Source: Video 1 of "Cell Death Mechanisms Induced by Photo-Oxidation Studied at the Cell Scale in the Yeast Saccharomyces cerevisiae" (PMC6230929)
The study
The authors expose living budding yeast (Saccharomyces cerevisiae, wild-type strain BY4742, early stationary phase, in PBS) to intense 830 nm two-photon light, equivalent to about 415 nm one-photon excitation, and follow photo-oxidation inside and around single cells. No photosensitizer is added.

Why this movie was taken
It illustrates the treatment of one targeted cell in a field of cells. Each cycle has 2 s of stimulation of that cell at 1.5 x 10^4 W/cm2, then 4 s of imaging of the whole field at 400 W/cm2. Green is a probe that fluoresces after reacting with singlet oxygen; it is either SOSG (does not cross intact membranes) or APF (enters cells), and the caption does not say which. Emission was collected around 445 and 525 nm; what the blue-purple signal reports is not stated. Single panel; the targeted cell is not marked. Playback is accelerated 60x; there is no printed clock or scale bar. The imaged area was 1,764 µm2, about 42 µm across if the full square field is shown.

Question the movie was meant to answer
How do the probe signal and the appearance of the targeted cell change during repeated light exposure, and how do they compare with untargeted cells?

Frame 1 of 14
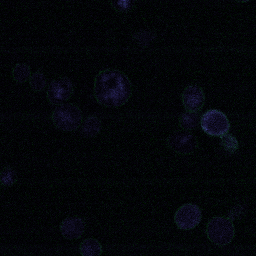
These budding yeast are in early stationary phase, resting in buffer without nutrients. Each cell has a porous wall around a plasma membrane that limits what enters. Inside, the cytoplasm holds mitochondria, a vacuole and light-absorbing molecules such as flavins and porphyrins. In other work, such molecules excited near 415 nm pass energy to oxygen and form singlet oxygen, which oxidises lipids and proteins within a short distance of where it forms. The experiment asks whether a cell's own pigments can do this, and how far the damage stays confined to the targeted cell.

At the start, the cells look intact and show little oxidation. The probe signal is only a faint rim at most cell surfaces, probably probe held in or near the wall, with little inside. The short-wavelength signal fills the cell bodies unevenly and is probably autofluorescence, perhaps largely NAD(P)H. In the largest cell, about 6 µm across, it surrounds a dark area that is likely a vacuole.

The cells already differ: one has a brighter rim, and the small cell touching it, possibly its bud, carries more probe signal. They may bind more probe or have weaker membranes; one frame cannot show which cell is targeted.

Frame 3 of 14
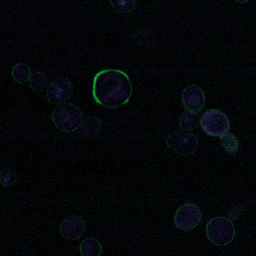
The largest cell is almost certainly the target: oxidised probe has built up sharply at its surface, mostly by frame 2 with a smaller gain since. Singlet oxygen travels well under a micrometre before it is lost, so the probe probably reacted close to the wall and plasma membrane. Pigments in or just under the membrane could be the source, although in other work SOSG can itself sensitise oxygen under light (PMC6135792). Two opposite ends of one weak stretch lie on a straight line, and so do those of the other, at right angles to it. The stimulated area therefore probably has straight edges and leaves these two bulging sides of the cell outside, so the reaction stays where the light falls.

The cell's interior stays free of probe signal, so if the probe is SOSG, the membrane still excludes it. Inside, the short-wavelength signal has dimmed by about a third and lost contrast, which fits bleaching or oxidation of NAD(P)H and does not by itself show death. A faint short-wavelength rim now follows the probe rim, probably probe emission reaching that channel.

Untargeted cells gain only slightly stronger rims and keep most of their internal signal, probably a weak effect of the imaging light.

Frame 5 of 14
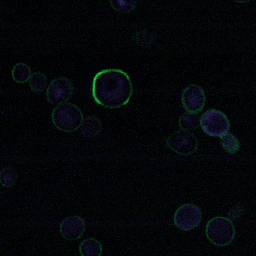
The target's surface is still being oxidised, but much more slowly than in the first cycles. Its mean rim signal rises by about a fifth over these two cycles, against a more than sixfold rise over the first two. Every stretch gains: the brightest by about 20%, the two weak ones by roughly half or more, yet these still carry only about a fifth of the brightest signal. Where the reaction went fastest, unreacted probe or oxidisable binding sites may be running low, although bleaching of the product could also flatten the rise.

Probe signal still does not fill the cytoplasm, so there is no sign of a leaking membrane. The short-wavelength signal inside has stopped falling and forms a dim arc around the likely vacuole, which stays in place; the brighter cytoplasmic patches around it have faded.

Rims on untargeted cells have become clearer throughout the field. Cells far from the target gain about as much as near ones, which argues against oxidants spreading from it. The repeated imaging light probably oxidises probe at each cell's own surface, though slow probe binding could add to this. Their internal short-wavelength signal holds steady on average, so the dimming in the target comes from the stronger light.

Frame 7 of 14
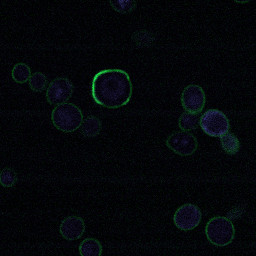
The target's surface oxidation is approaching a plateau: its mean rim signal gains only about a tenth in two cycles. The gains are uneven, including part of the brightest side and the far weak stretch, while other bright stretches no longer change. The rim can be traced all the way round, but the two weak stretches still reach only about a quarter of the brightest signal. This supports local limits on reactive probe or binding sites, though bleaching of the product remains possible.

The lit stretches of the wall have also moved outward by about 0.1-0.2 µm since frame 2, while the weakly lit sides have not, so the outline looks squarer. Light damage may be softening the wall so that turgor stretches it there.

The plasma membrane still shows no sign of leaking. Inside, the arc of short-wavelength signal has given way to a central haze around a smaller dark area. The haze fades toward the wall about as it did at the start, so there is no clear evidence that the cytoplasm has drawn back.

Untargeted cells keep gaining rim signal, by about a quarter on average, so they have not reached a plateau. In one, a single bright internal patch becomes two, probably organelles such as mitochondria moving through the focal plane.

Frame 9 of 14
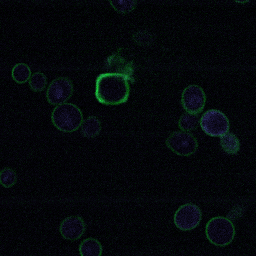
The targeted cell has ruptured: its plasma membrane and wall have failed near one corner, and turgor has probably driven cell contents out. The weak point shows first: in frame 8 the wall at that corner bulges about 0.3 µm beyond its early position and its probe rim dims by nearly half, while the cell is still closed. One frame later a plume lies at that corner and the cell is about a fifth narrower in both directions, from about 6.2 to 5 µm. Yeast walls are elastic and stretched by turgor (PMC6763471), so sudden pressure loss would let the wall recoil and thicken the rim. The rim is also more even, perhaps because the shrunken wall now lies wholly in the stimulated area. The wall holds a rounded-square shape, so it has been breached rather than dissolved.

A local bulge before rupture suggests that the lit wall weakened until turgor broke it, with oxidative damage a likely cause, although local heating or a vapour bubble could also contribute.

The plume carries probe signal, perhaps oxidised probe bound to expelled cytoplasm or membrane. The likely vacuole lost definition in frame 8, and the short-wavelength signal inside now halves, fitting loss of soluble contents. Probe does not yet fill the interior. Untargeted cells keep their size and outline, so visible rupture stays confined to the target.

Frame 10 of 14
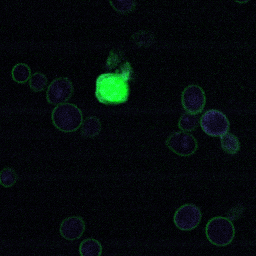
The targeted cell has lost its barrier: within one frame of the rupture, oxidised probe fills its interior, far brighter than the rim ever was. The sudden change after many cycles of exclusion best fits a probe such as SOSG entering through the broken membrane, although APF is not ruled out. Cytoplasmic proteins probably offer many binding sites, and exposed pigments, or the probe itself, may make more singlet oxygen under the next light pulse. The one-frame lag could mean that probe had already entered but still needed light to be oxidised, or that the membrane opened fully only now.

No probe-free space remains in the core, so any vacuole still present has probably been breached too; it had already lost definition before the rupture. The wall keeps its size and rounded-square shape, with a dimmer layer around the bright contents, so recoil appears complete. The plume brightens at the breach, while another part lies separate.

Untargeted cells show no new probe filling, including those nearby; the small cell with diffuse probe signal from the start stays much as it was.

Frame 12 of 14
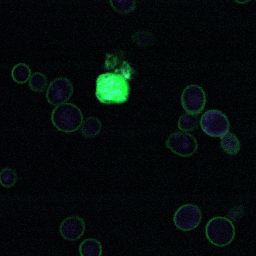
The dead cell's contents are still being oxidised, and the bright, probe-filled region has spread outward toward the wall. The dimmer layer that surrounded the core narrows by about a fifth, mostly by frame 11, but a patchy layer remains and is widest along one side. Probe and damaged cytoplasm probably mix into this space, and each light pulse oxidises more. The core's probe signal is already at its display limit, so it cannot show any further rise.

A mottled short-wavelength signal doubles across the interior and grows in the brightest clump of the plume. This is unlikely to be recovering NAD(P)H in a ruptured cell. It could come from fluorescent products of oxidised proteins and lipids, or from intense probe signal reaching that channel, as probably happened at the rims earlier.

The expelled material becomes clumpier but stays beside the breach. Soluble proteins would diffuse away within seconds, so it is probably aggregated or membrane-bound. The wall keeps its size and shape.

Untargeted rims keep rising, by about a seventh since frame 10, and no new cell fills with probe. Neither the spill nor repeated imaging has visibly breached them.

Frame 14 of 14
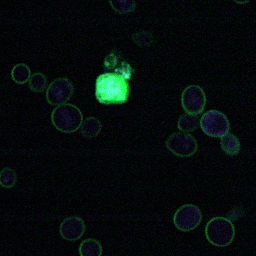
The dead cell's remains keep changing with each pulse, although its barrier is long gone. The short-wavelength signal rises again, across the interior and in the clump at the breach. In the core this could be leak from the probe channel, because the probe signal there is clipped and the short-wavelength share at the core's dimmer edge matches that of the earlier rims. The clump is better evidence for something new: at equal probe brightness it carries about one and a half times the short-wavelength share of the cell's edge. Fluorescent products of oxidised proteins are plausible; in other work, oxidised tyrosines join into dityrosine, which emits blue light (PMC9331647).

The outward spread of oxidised probe has stalled, leaving a patchy dim layer inside the wall, widest along one side. The wall holds its shape. The farther expelled piece draws into a ring around a darker centre, perhaps membrane closing into a vesicle, though rotation or focus could look similar.

Untargeted rims now rise only slightly, and outlines are unchanged with no new probe filling. The target went from surface oxidation to a local bulge, rupture and flooding, while its neighbours kept their barriers. That suggests the damage is local and dose-dependent, but intact outlines do not prove the neighbours are unharmed.

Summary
These stationary-phase yeast cells each hold a turgid cytoplasm behind a plasma membrane and an elastic wall. Light absorbed by the cell's own pigments probably passes energy to oxygen, making singlet oxygen that oxidises nearby molecules and probe. No clock is printed; if each frame is one 6 s cycle, frame 1 is 0 s and frame 14 about 78 s.

At 0 s the target carries only a faint rim of probe signal. Its surface oxidises quickly by frame 2 (6 s), then more slowly toward a plateau by frame 7 (36 s), while its interior excludes probe signal and its short-wavelength signal dims. In frame 8 (42 s) one corner bulges and its rim dims. By frame 9 (48 s) the cell has ruptured there, lost about a fifth of its width and expelled contents. By frame 10 (54 s) oxidised probe fills it. Until 78 s the short-wavelength signal climbs in the remains, inside a wall that holds its shape. Untargeted cells gain thin rims steadily but keep their outlines.

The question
The movie answers clearly for appearance and partly for mechanism. Probe signal in the target rises at the surface (frames 1 to 5), levels off, then floods the interior (frame 10), one frame after rupture and shrinkage (frame 9). Untargeted rims start as faintly and rise more slowly, on average four- to fivefold by frame 14, to nearly half the target's level before rupture; none ruptures or newly fills. Imaging light or slow probe binding could cause this rise. One small, possibly budded cell has diffuse signal from the start, so it is an exception to probe exclusion but not a response to the targeted treatment.

The movie follows one target without probe-free or oxygen-free controls. It cannot identify the probe, prove singlet oxygen caused the rupture, or show that neighbours stayed viable.

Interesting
1. The target's rim drops abruptly along two straight lines at right angles (frames 2 to 8), and only the lit stretches bulge outward, by 0.1-0.3 µm. A straight-edged stimulation region clipping the cell probably explains the rim, and wall weakening within it the squarer shape. Confidence is high for the rim, moderate for the shape. Test by moving or rotating the stimulated region and staining the wall.

2. The corner that bulges and dims in frame 8 is where the cell bursts and recoils in frame 9, so turgor probably drives expulsion through a weakened patch of wall. Confidence is moderate, because heating or a vapour bubble could also break the wall. Test by raising external osmolarity, removing oxygen or adding a singlet-oxygen quencher, with faster imaging.

3. Short-wavelength signal falls before rupture inside the cell but rises afterwards in the core and the expelled clump (frame 14). It also follows the probe rim from frame 2, so much of it may be probe emission reaching that channel; only the clump clearly exceeds the share seen at the rims. Oxidised proteins and lipids may add to it; confidence is low. Test by repeating without probe and measuring emission spectra and lifetimes.

